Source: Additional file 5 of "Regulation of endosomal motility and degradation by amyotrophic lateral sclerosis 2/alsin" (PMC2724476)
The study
The authors culture hippocampal neurons from newborn wild-type mice and from mice lacking alsin (ALS2-/-), a protein linked to a juvenile form of amyotrophic lateral sclerosis and thought to act on the GTPase Rab5. They label early endosomes with GFP-Rab5 and study their size, movement and fate.

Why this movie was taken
It belongs to a set of five live recordings comparing genotypes and transfections. Here an ALS2-/- neuron carries GFP-Rab5 plus an empty DsRed vector, the control for putting ALS2 back as DsRed-ALS2. A single greyscale strip is shown, presumably the GFP channel, in which bright spots are GFP-Rab5-positive vesicles. Widefield fluorescence, 60x water objective. The paper says all movies cover 5 min; the methods give 150 time points at 1 s intervals, which does not fully agree, so the frame interval is about 1 to 2 s. The white bar is unlabelled, probably 10 µm as stated for the first movie. The paper describes this motility analysis in dendrites; the position of the cell body in this strip is not stated.

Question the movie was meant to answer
How do the GFP-Rab5 vesicles behave over time in this control-transfected knockout neuron: do they change position, and if so which ones, how far and in which direction?

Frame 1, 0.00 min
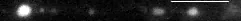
The strip shows a stretch of neurite, presumably a dendrite, from a hippocampal neuron that lacks alsin, with its early endosomes marked by GFP-Rab5. In its GTP-bound state, Rab5 sits on endosome membranes and recruits effectors that drive tethering, fusion and coupling to the cytoskeleton. In other work, early endosomes alternate pauses with runs along microtubules, pulled by dynein and kinesins; dendritic microtubules have mixed polarity, so travel can go either way. Alsin activates Rab5 by promoting GTP loading (PMC2842444), so its loss could alter endosome fusion, size and motility. The empty DsRed vector restores nothing, making this cell the knockout baseline for the ALS2 rescue.

At the start the endosomes are sparse and unequal. One very bright compartment lies near one end, with two faint vesicles about 3 and 5 µm from it and another faint one farther along. Two moderately bright endosomes, about 6 µm apart, occupy the other half, with a very weak signal about 2.3 µm from the elongated one and a diffuse signal beyond them. The bright compartment spans about 2 µm, whereas the nearest faint vesicle spans only about 0.8 µm, so blur alone does not explain its size; it may be a large endosome or a cluster, with saturation hiding its interior. The dim vesicles probably carry less Rab5 membrane. A single frame cannot show which are moving, and without the cell body's position, direction can only be given relative to these neighbours.

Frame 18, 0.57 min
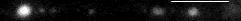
The endosomes stay parked over this first half minute: the large bright compartment, the two moderately bright endosomes and the three faint vesicles all hold their places and spacing to within about 0.1 µm. In other work, a motor-driven run along microtubules covers roughly a micrometre per second, so a sustained run would be obvious here. Such small drift suggests that these endosomes are held in place, perhaps by actin, tethering to neighbouring membrane or balanced opposing motors. None visibly fuses or splits.

GFP-Rab5 dims by about 10% on the brighter endosomes within the first four seconds or so, then stays nearly level apart from a slight dip at the end. The background falls along with them both times, so a change in illumination or display fits better than Rab5 leaving the membrane, and better than photobleaching, which should continue steadily. The smaller saturated core of the bright compartment therefore need not mean that it shrank. Pausing is common for early endosomes in dendrites, so this stillness cannot by itself be blamed on the loss of alsin.

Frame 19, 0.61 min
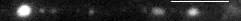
The endosomes remain parked over these two seconds or so: the bright compartment, the two moderately bright endosomes and the faint vesicles all keep their positions and spacing, and none visibly fuses or splits. A motor-driven run at typical speeds would have carried a vesicle a micrometre or more, so none made a sustained run in this short window.

GFP-Rab5 brightens on every endosome at once, by roughly a quarter on most, and the background between them and the diffuse signal at the far end brighten too. Rab5 loading onto membranes from the cytosol would be expected to brighten endosomes while leaving their surroundings unchanged or dimmer, so a shift in illumination or display is the likelier cause, and the apparently larger endosomes need not have gained membrane.

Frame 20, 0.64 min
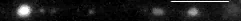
The endosomes stay parked for another couple of seconds: the bright compartment, the two moderately bright endosomes and the three faint vesicles hold their positions and spacing, with no fusion, splitting or new arrival.

GFP-Rab5 dims on all of them together, and so do the background and the diffuse signal at the far end, reversing the brightening just before. Rab5 cycling between membrane and cytosol would not raise and then lower every endosome and its surroundings in step within seconds, so this supports a fluctuation in illumination or display. The change in outline of the endosome nearest the diffuse signal accompanies this dimming and is too close to the resolution limit to show membrane budding or tubulation. The fainter look of the small vesicles likewise need not mean that they lost Rab5. Position is therefore the safer readout here, and it still shows pausing, which a brief window cannot tie to the loss of alsin.

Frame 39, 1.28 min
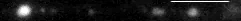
The endosomes remain parked through a further 38 seconds or so, bringing the pause to more than a minute, with one small exception. The faint vesicle nearest the bright compartment creeps about 0.1 µm away from it, well beyond its moment-to-moment jitter but far too slowly for a motor-driven run; the others keep their order and spacing with no net travel. Such creep could come from a yielding tether or slow movement of the surrounding cytoskeleton. Free diffusion would probably have let the small vesicles wander farther over this time, so anchoring, perhaps to actin or neighbouring membrane, now looks likelier than chance pauses between motor-driven runs.

The elongated endosome of the moderately bright pair looks faintly two-lobed at the end, but the dip is no deeper than its usual mottling and no part separates, so this is not evidence of fission. A very weak GFP-Rab5 signal about 2.3 µm from it, toward the faint vesicles, hovers near detection in single frames without travelling. GFP-Rab5 also flares on all endosomes together with the background in two separate moments, as before, which again does not report Rab5 exchange. Anchoring cannot yet be attributed to missing alsin.

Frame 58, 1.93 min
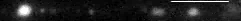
The early endosomes stay parked for another 39 seconds or so, extending the pause to nearly two minutes. The bright compartment, the moderately bright pair and the three faint vesicles show no net displacement beyond about 0.1 µm, and none fuses, splits or leaves. The faint vesicle nearest the bright compartment stops creeping outward and falls back very slightly, so its earlier shift was not the start of a run. Large and small endosomes alike stay put, so size-dependent drag alone is a poor explanation; they are probably tethered, or their motors are disengaged.

The elongated endosome keeps one outline, and its two-lobed look does not persist. The very weak GFP-Rab5 signal about 2.3 µm from it stays in the same place, so it may be a dim, anchored vesicle rather than a passing carrier. The bright compartment's edge only flickers, showing no budding, though its saturated core could hide exchange of Rab5 or cargo. Whether missing alsin contributes still needs the rescued neuron.

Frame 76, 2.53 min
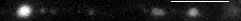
The early endosomes remain parked, so the pause now spans about two and a half minutes, with labels that imply about 2 s per frame. The bright compartment, the moderately bright pair and the three faint vesicles wobble by only about 0.1 µm, with no run, fusion or splitting. No mobile carrier is seen either: at about 1 µm per second, one would need roughly 40 s to cross this stretch, so even one as dim as the weak signal beside the elongated endosome should have shown up, though a still dimmer or faster one could be missed.

That weak GFP-Rab5 signal persists in place, which strengthens the case for a dim, anchored vesicle. Two weaker ones hold still as well, one about 2.2 µm from the farthest faint vesicle, on the side toward the bright compartment, and one between the moderately bright pair. The bright compartment's edge changes irregularly without any bud persisting or separating. Stable tethering still fits best, but stalled motors or damaged microtubules could look the same, and one neurite cannot show whether missing alsin is responsible.

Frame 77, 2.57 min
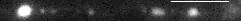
The early endosomes stay parked over these two seconds or so. The bright compartment, the moderately bright pair and the three faint vesicles keep their order and spacing to within about 0.1 to 0.2 µm, with no run, fusion or splitting.

GFP-Rab5 brightens on all of them together, along with the background and the diffuse signal at the far end. This repeats the earlier step up, so it again points to illumination or display rather than Rab5 loading from the cytosol. The endosome nearest the diffuse signal looks larger and brighter in its core, but that probably reflects the same step, not membrane gain.

The step does help detection: the faint vesicles, and the weak signal beside the elongated endosome, show up more clearly at their old positions. Their earlier dimness was therefore not lasting loss of Rab5, and no previously hidden carrier appears between them. Long-lived anchoring remains the best reading, with alsin's role still untested here.

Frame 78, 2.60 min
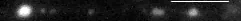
The early endosomes stay parked over these two seconds or so: the bright compartment, the moderately bright pair and the three faint vesicles hold their order and spacing to within about 0.1 to 0.2 µm, with no run, fusion, splitting or arrival.

GFP-Rab5 dims on all of them, and the background and far-end diffuse signal dim too, so the brightening I called a step was only a brief flicker, like the earlier one. Rab5 leaving endosomes for the cytosol should not darken their surroundings, so neither change reports Rab5 exchange. The endosome nearest the diffuse signal loses its bright core and looks mottled, but it keeps its place and extent, and no fragment separates; this is probably noise at lower signal rather than membrane breaking up. The weak signal beside the elongated endosome sinks back toward detection for the same reason. Stable tethering remains the likeliest explanation.

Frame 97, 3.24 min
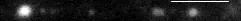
The early endosomes stay parked for another 38 seconds or so, stretching the pause past three minutes by the labelled times. The bright compartment, the moderately bright pair and the three faint vesicles wobble by only about 0.1 µm and show no fusion, splitting or run. A pause this long, shared by large and small endosomes, continues to favour stable tethering or disengaged motors over brief rests between runs.

GFP-Rab5 fades by a few per cent on most endosomes, and the bright compartment's saturated core fluctuates and ends somewhat smaller without any bud separating. Slow photobleaching probably contributes, alongside the flicker seen earlier. The faint vesicle second from the bright compartment is among those that dim but remains visible above background in its place, so it shows neither departure nor a loss of Rab5 of its own. The weak signal beside the elongated endosome varies near detection in place, giving no sign of a travelling carrier.

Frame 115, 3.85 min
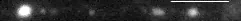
The early endosomes stay parked for another 37 seconds or so, taking the pause to nearly four minutes by the labelled times. The bright compartment, the moderately bright pair and the three faint vesicles wobble by about 0.1 to 0.2 µm without net travel, fusion or splitting, so long-lived tethering or disengaged motors remain the likeliest explanations.

GFP-Rab5 dims on all of them shortly before the end, then rebounds along with the background, which again points to illumination or display rather than Rab5 exchange. The dim moment is useful because the bright compartment briefly loses its saturated core. It still measures about 1.9 by 1.7 µm, more than twice the width of the nearest faint vesicle, so saturation and blur do not account for its size. It shows one broad peak without clearly separate members; this gives no support for a loose cluster, though a tight one would look the same. It could be an enlarged endosome, but one compartment cannot tie that size to missing alsin. The faint vesicle second from it stays in its old place throughout.

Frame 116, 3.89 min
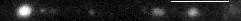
The early endosomes stay parked over these two seconds or so: the bright compartment, the moderately bright pair and the three faint vesicles keep their order and spacing to within about 0.1 to 0.2 µm, with no run, fusion, splitting or arrival.

GFP-Rab5 dims on all of them along with the background and far-end diffuse signal, so the rebound just before was another brief fluctuation in illumination or display, not Rab5 loading and release. The endosome nearest the diffuse signal loses its bright core and its mottling rearranges, but no fragment separates, so this shows neither budding nor fission. Slow photobleaching remains possible beneath the flicker, since a transient brightening says nothing about the trend. Stable tethering or disengaged motors still fit the unchanged positions, with alsin's contribution untested in this neuron alone.

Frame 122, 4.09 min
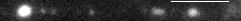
The early endosomes stay parked through another 12 seconds or so, long enough for a sustained motor-driven run at about 1 µm per second to cover roughly the length of the scale bar. The bright compartment, the moderately bright pair and the three faint vesicles all keep their places to within about 0.1 to 0.2 µm, with no fusion, splitting or new arrival, so tethering or disengaged motors still fit best.

GFP-Rab5 weakens on the bright compartment and the pair about midway, then strengthens on all of them at the end, when the background and far-end diffuse signal also rise. That shared jump again points to illumination or display, so the bright compartment's wider saturated core does not show membrane gain or Rab5 loading. Its ragged edge beforehand changes from moment to moment without a bud separating. The second faint vesicle and the weak signal beside the elongated endosome show better at their old positions, supporting anchored membrane there.

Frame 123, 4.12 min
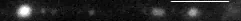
The early endosomes stay parked over these two seconds or so. The bright compartment, the moderately bright pair and the three faint vesicles keep their order and spacing to within about 0.1 to 0.2 µm, with no run, fusion, splitting or arrival. A sustained motor-driven run would have covered a micrometre or more, so tethering or disengaged motors still fit best.

GFP-Rab5 dims on all of them, and so do the background and the far-end diffuse signal, so the jump at the end of the last interval was another brief fluctuation in illumination or display rather than Rab5 cycling on and off the membrane. The endosome nearest the diffuse signal loses its bright core and turns mottled, as in the earlier dimmings, but it stays in place and no fragment separates, so this shows no budding or fission. The weak signal beside the elongated endosome sinks toward detection again, without any sign of travel.

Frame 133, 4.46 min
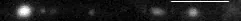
The early endosomes stay parked for another 20 seconds or so. The bright compartment, the moderately bright pair and the three faint vesicles wobble by only about 0.1 to 0.2 µm, with no run, fusion, splitting or arrival, so tethering or disengaged motors still fit best. The elongated endosome edges a little under 0.1 µm toward the faint vesicles, far too slowly for a motor-driven run.

The bright compartment's saturated core shrinks and turns patchy about two-thirds of the way through, then partly recovers. With less saturation, a swollen endosome could in principle show GFP-Rab5 as a rim around a dark lumen, but the dim pits here shift from moment to moment and no stable ring forms. They are probably noise, so the compartment could still be one endosome or a tight cluster. Its core ends a little smaller than it began, within the earlier flicker, possibly with slight photobleaching. The second faint vesicle dims and looks smeared at the same moment but stays visible in place and then recovers, so it neither left nor lastingly lost Rab5.

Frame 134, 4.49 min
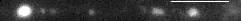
The early endosomes stay parked over these two seconds or so. The bright compartment, the moderately bright pair and the three faint vesicles keep their order and spacing to within about 0.1 to 0.2 µm, with no run, fusion, splitting or arrival, so tethering or disengaged motors still fit best.

GFP-Rab5 brightens on all of them, and the background and far-end diffuse signal rise too, as in the earlier flickers. Rab5 loading from the cytosol should not brighten the surroundings, so the bright compartment's wider saturated core does not show membrane gain. The endosome nearest the diffuse signal gains a bright oblique streak within its existing extent, but this is close to the resolution limit and is not evidence of a tubule. The second faint vesicle and the weak signal beside the elongated endosome stand out again at their old positions, which supports persistent, anchored membrane there.

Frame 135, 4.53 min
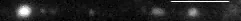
The early endosomes stay parked over these two seconds or so: the bright compartment, the moderately bright pair and the three faint vesicles keep their order and spacing to within about 0.1 to 0.2 µm, with no run, fusion, splitting or arrival. Tethering or disengaged motors still fit best, and alsin's part in this stillness remains untested here.

GFP-Rab5 dims on all of them together with the background and far-end diffuse signal, so the brightening just before was another flicker in illumination or display, not Rab5 loading and release. The endosome nearest the diffuse signal loses most of its bright oblique streak without any membrane extending or separating, which supports reading the streak as noise rather than a tubule. The second faint vesicle and the weak signal beside the elongated endosome sink toward detection in place, as in earlier dimmings, so neither shows departure or lasting Rab5 loss.

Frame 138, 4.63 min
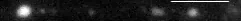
The early endosomes stay parked for another six seconds or so. The bright compartment, the moderately bright pair and the three faint vesicles keep their places to within about 0.1 to 0.2 µm, with no run, fusion, splitting or arrival, so stable tethering or disengaged motors still fit best.

A tiny GFP-Rab5 speck sits on the edge of the bright compartment at first and is gone within about four seconds. A budding carrier should lengthen, detach or reappear nearby, and nothing does; the speck is also smaller than the microscope can resolve, so it is probably noise. The second faint vesicle and the weak signal beside the elongated endosome strengthen slightly and then fade in place, as does the far-end diffuse signal, so neither shows departure or Rab5 exchange.

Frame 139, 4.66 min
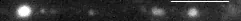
The early endosomes stay parked over these two seconds or so. The bright compartment, the moderately bright pair and the three faint vesicles keep their order and spacing to within about 0.1 to 0.2 µm, with no run, fusion, splitting or arrival, so tethering or disengaged motors still fit best.

GFP-Rab5 brightens on most of them, most obviously the bright compartment and the pair, and the background and far-end diffuse signal rise too. Rab5 loading from the cytosol should not lift the surroundings, so this is another flicker in illumination or display. The bright compartment's patchy core fills to saturation and its apparent edge spreads on all sides, as a brighter blurred spot would, so it need not have gained membrane. The elongated endosome looks faintly two-lobed again without its ends moving apart, so this is not fission. The weak signal beside it re-emerges in its old place, consistent with anchored membrane.

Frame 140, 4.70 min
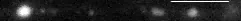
The early endosomes stay parked over these two seconds or so. The bright compartment, the moderately bright pair and the three faint vesicles keep their order and spacing to within about 0.1 to 0.2 µm, with no run, fusion, splitting or arrival, so tethering or disengaged motors still fit best.

GFP-Rab5 dims on the bright compartment and the pair, and the background and far-end diffuse signal fall with them, so the brightening just before was another flicker in illumination or display rather than Rab5 loading and release. The endosome nearest the diffuse signal loses its brightest patches but keeps its centre and extent, which gives no sign of budding or shrinkage. The elongated endosome's faint two-lobed look softens without its ends moving, again arguing against fission. The second faint vesicle remains visible in its old place against the darker background, consistent with persistent, anchored membrane.

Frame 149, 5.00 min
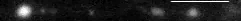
The early endosomes stay parked for this last 18 seconds or so, and none of the six makes a sustained run at any point I have followed. The bright compartment, the moderately bright pair and the three faint vesicles again wobble by only about 0.1 µm, with no fusion, splitting or arrival. Over the whole period two of them do creep: the faint vesicle nearest the bright compartment ends about 0.2 µm farther from it, mostly within the first half, and the elongated endosome ends just under 0.2 µm nearer the faint vesicles. That is more than a hundred times slower than motor transport, so this knockout neurite shows confinement with slight give rather than directed transport, most simply explained by tethering or disengaged motors.

The bright compartment's saturated core turns patchy at the end, but its specks and pits rearrange throughout and none detaches, so they show neither budding nor a Rab5 rim. The faint vesicle farthest from it briefly looks spiky, too small and dim a change to be tubulation. GFP-Rab5 has faded by roughly 10% on most endosomes since the first half minute, as slow photobleaching would do.

The labels imply 2 s frames; at 1 s, the whole pause would be about 2.5 minutes. Alsin's role needs the rescued and wild-type neurons.

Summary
GFP-Rab5 marks early endosomes in a neurite, presumably a dendrite, of a hippocampal neuron lacking alsin. In other work, active Rab5 recruits effectors for tethering, fusion and cytoskeletal coupling, and dynein and kinesins pull endosomes along microtubules in bursts. Alsin activates Rab5 (PMC2842444), and the empty DsRed vector restores nothing.

At 0.00 min the neurite holds one very bright compartment, two moderately bright endosomes and three faint vesicles. All six stay parked through 0.57, 1.93, 3.85 and 5.00 min, with small wobble and, for two of them, a creep of about 0.2 µm. I saw no sustained run, fusion, fission or arrival. Such a long shared pause suggests tethering or disengaged motors, though neither is shown directly.

GFP-Rab5 repeatedly brightens for a single frame together with the background, for example at 0.61, 2.57, 3.85, 4.09, 4.49 and 4.66 min. These flickers probably reflect illumination or display, not Rab5 exchange. Beneath them, most endosomes fade by about 10%, as slow photobleaching would do. The labels imply 2 s frames; at 1 s, the pause would be about 2.5 min.

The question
The movie answers clearly for the endosomes resolved in this strip: none travels. Frames at 0.00, 1.93, 3.85, 4.49 and 5.00 min show all six in the same order, with spacing changed by no more than about 0.2 µm. The faint vesicle nearest the bright compartment creeps about 0.2 µm away from it, mostly before 3 min, and the elongated endosome creeps just under 0.2 µm toward the faint vesicles. Both exceed measurement error but are over a hundred times slower than motor transport. The bright compartment and the round endosome keep their 29 µm separation, so the field did not drift.

The companion movies give this stillness a context. In the wild-type neuron, one bright endosome travels about 25 µm toward the cell body at roughly 0.4 to 0.5 µm/s when frames are taken as 2 s, although several neighbours stay put. The untransfected knockout is again mostly parked, and the ALS2-rescued neuron shows slow shifts of a few micrometres. This fits alsin supporting endosome movement, but each is a single recording.

It answers only partly for the neuron. Very dim or fast carriers could be missed, the cell body's position is unknown, and one neurite cannot show whether missing alsin causes the stillness. That needs many neurites of each kind.

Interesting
1. Size does not predict stillness: the large bright compartment and two faint vesicles show little or no creep, while one faint vesicle and the elongated endosome creep. Shared anchoring with some give, perhaps to actin at spines or synapses, could explain this. Confidence: high in the confinement and in the creep, low in the cause. Test by tracking endosomes with actin, microtubule and postsynaptic markers, then depolymerizing actin; moving mitochondria or lysosomes in the same neurite would show that its tracks work.

2. The bright compartment carries far more GFP-Rab5 than its neighbours. In a dim, unsaturated moment just before 3.85 min it still measures about 1.9 by 1.7 µm with one peak, against about 0.8 µm for the smallest vesicles. It could be an enlarged endosome, a tight cluster or an effect of overexpression. Enlarged Rab5 endosomes have been reported in alsin-deficient neurons (PMC8773251, a review that rests partly on this same study). Confidence: high in the size, low in the structure. Test with super-resolution or correlative electron microscopy, and endogenous Rab5 and EEA1 staining.

3. A very weak signal stays about 2.3 µm from the elongated endosome, and two weaker ones also hold their places, one near the farthest faint vesicle and one between the moderately bright pair. They may be small anchored vesicles or out-of-focus ones. Confidence: high that they are real and stationary, low on identity. Test with z-stacks, a more sensitive camera and labelled transferrin, which would show whether they receive endocytic cargo.

